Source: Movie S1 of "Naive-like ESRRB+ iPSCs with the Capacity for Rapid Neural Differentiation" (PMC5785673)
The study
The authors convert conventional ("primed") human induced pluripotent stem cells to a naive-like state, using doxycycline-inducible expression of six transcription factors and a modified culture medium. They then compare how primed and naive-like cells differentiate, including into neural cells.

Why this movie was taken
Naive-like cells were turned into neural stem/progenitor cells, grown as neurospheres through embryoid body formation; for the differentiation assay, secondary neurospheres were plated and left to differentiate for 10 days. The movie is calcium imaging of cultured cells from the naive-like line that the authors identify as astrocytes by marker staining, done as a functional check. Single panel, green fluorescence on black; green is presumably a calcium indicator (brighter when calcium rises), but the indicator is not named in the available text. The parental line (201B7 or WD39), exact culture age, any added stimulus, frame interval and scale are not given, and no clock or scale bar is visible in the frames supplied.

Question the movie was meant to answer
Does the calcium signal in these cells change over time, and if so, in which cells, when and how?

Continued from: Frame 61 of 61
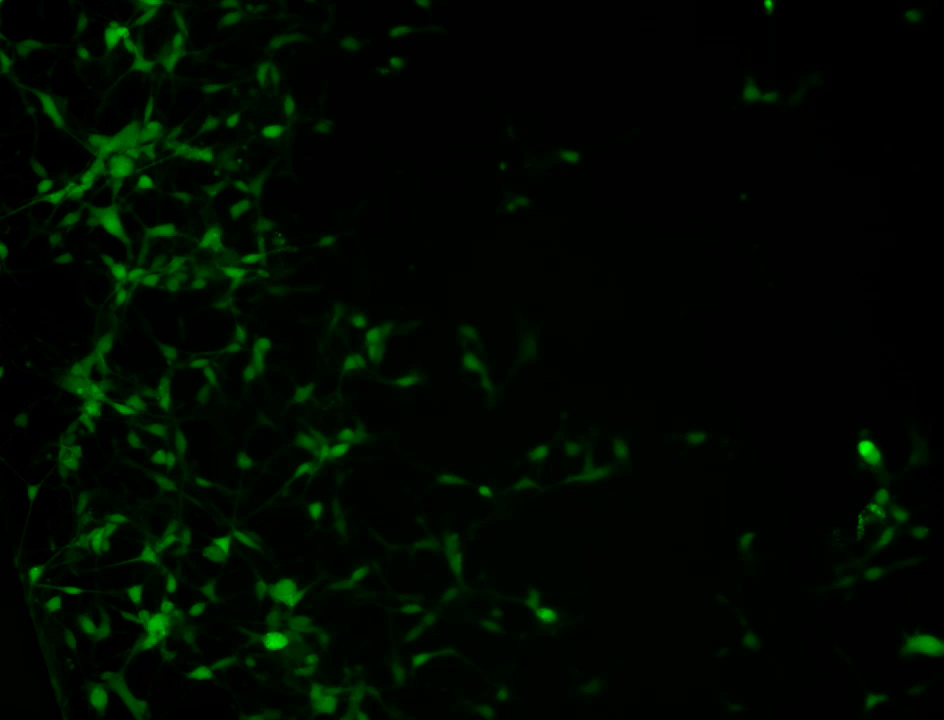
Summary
These neurosphere-derived cells, identified as astrocytes by the authors, keep calcium low until a trigger opens ER stores or membrane channels; pumps then clear it. They are quiet through frame 15. Between frames 12 and 13 loose particles shift together while the attached cells stay put, and at frame 16 calcium starts to rise in several separated cells of the dense region. Recruitment is heavy from frame 18 to 24, slows to about a third by frame 30 and is almost over by frame 45. About three fifths of the cell bodies sampled (148 of 240) rise by more than 40%, typically to about twice rest.

The summed signal peaks near frame 27 and then declines slowly to the end. Early cells rise within about a frame and recover furthest, while late cells rise over many frames and hold their signal longer. Bright non-responding cells stay level, so bleaching or a change of illumination cannot explain the rise or the fall. Onset times follow no spatial order and neighbours are no more synchronous than chance, which fits unequal sensitivity to a shared trigger rather than a wave.

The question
Yes: the calcium signal changes over time in individual cells. It rises from frame 16, first in scattered dense-region cells, with some sparse cells joining by frames 19–21, and most responders are up by frame 27. It then falls gradually. By frame 60 nearly half of the responders have lost more than half of their rise, some almost all of it, while others, such as the late compact cell, hold at about twice rest. One cell on the lower cluster rises a second time around frames 40–46; general oscillation and cell-to-cell spread are not shown. The trigger, real timing and calcium source remain unknown, and the signal alone cannot establish astrocyte identity.

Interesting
1. Speed and duration go together. The earliest cells rise fastest and also decline sooner, even when compared at equal times after onset. Stronger receptor drive with brief store release, against weak drive with lasting entry, could explain this. In cultured human astrocytes the sustained phase of the ATP response needs calcium entry [PMC5601250], and a P2X7 agonist gives a slow, sustained rise [PMC3903030]. I am fairly sure of the pattern, not the cause. Calcium-free medium, store-operated and P2X7 blockers, and staining the same cells for GFAP and neuronal markers would test it.

2. Sparse cells respond less often, but not clearly later or more weakly. Only about a quarter of those beyond the dense region rise (8 of 32), against about two thirds elsewhere (140 of 208), while their onsets and peak sizes are similar. Fewer sparse cells may carry the receptor, or more may be immature or unhealthy. My confidence is moderate, because the sparse cells are few. Uniform ATP followed by identity and viability staining would test it.

3. The medium probably moved just before the response. Two loose specks, nearly still until then, shift in the same direction between frames 12 and 13 and keep drifting, and the first cells fire three to four frames later. An added solution is the likeliest reason, acting chemically or through mechanical disturbance, though particles show only flow and not what was added. Vehicle-only addition, with and without purinergic or mechanosensitive-channel blockers, would separate these.

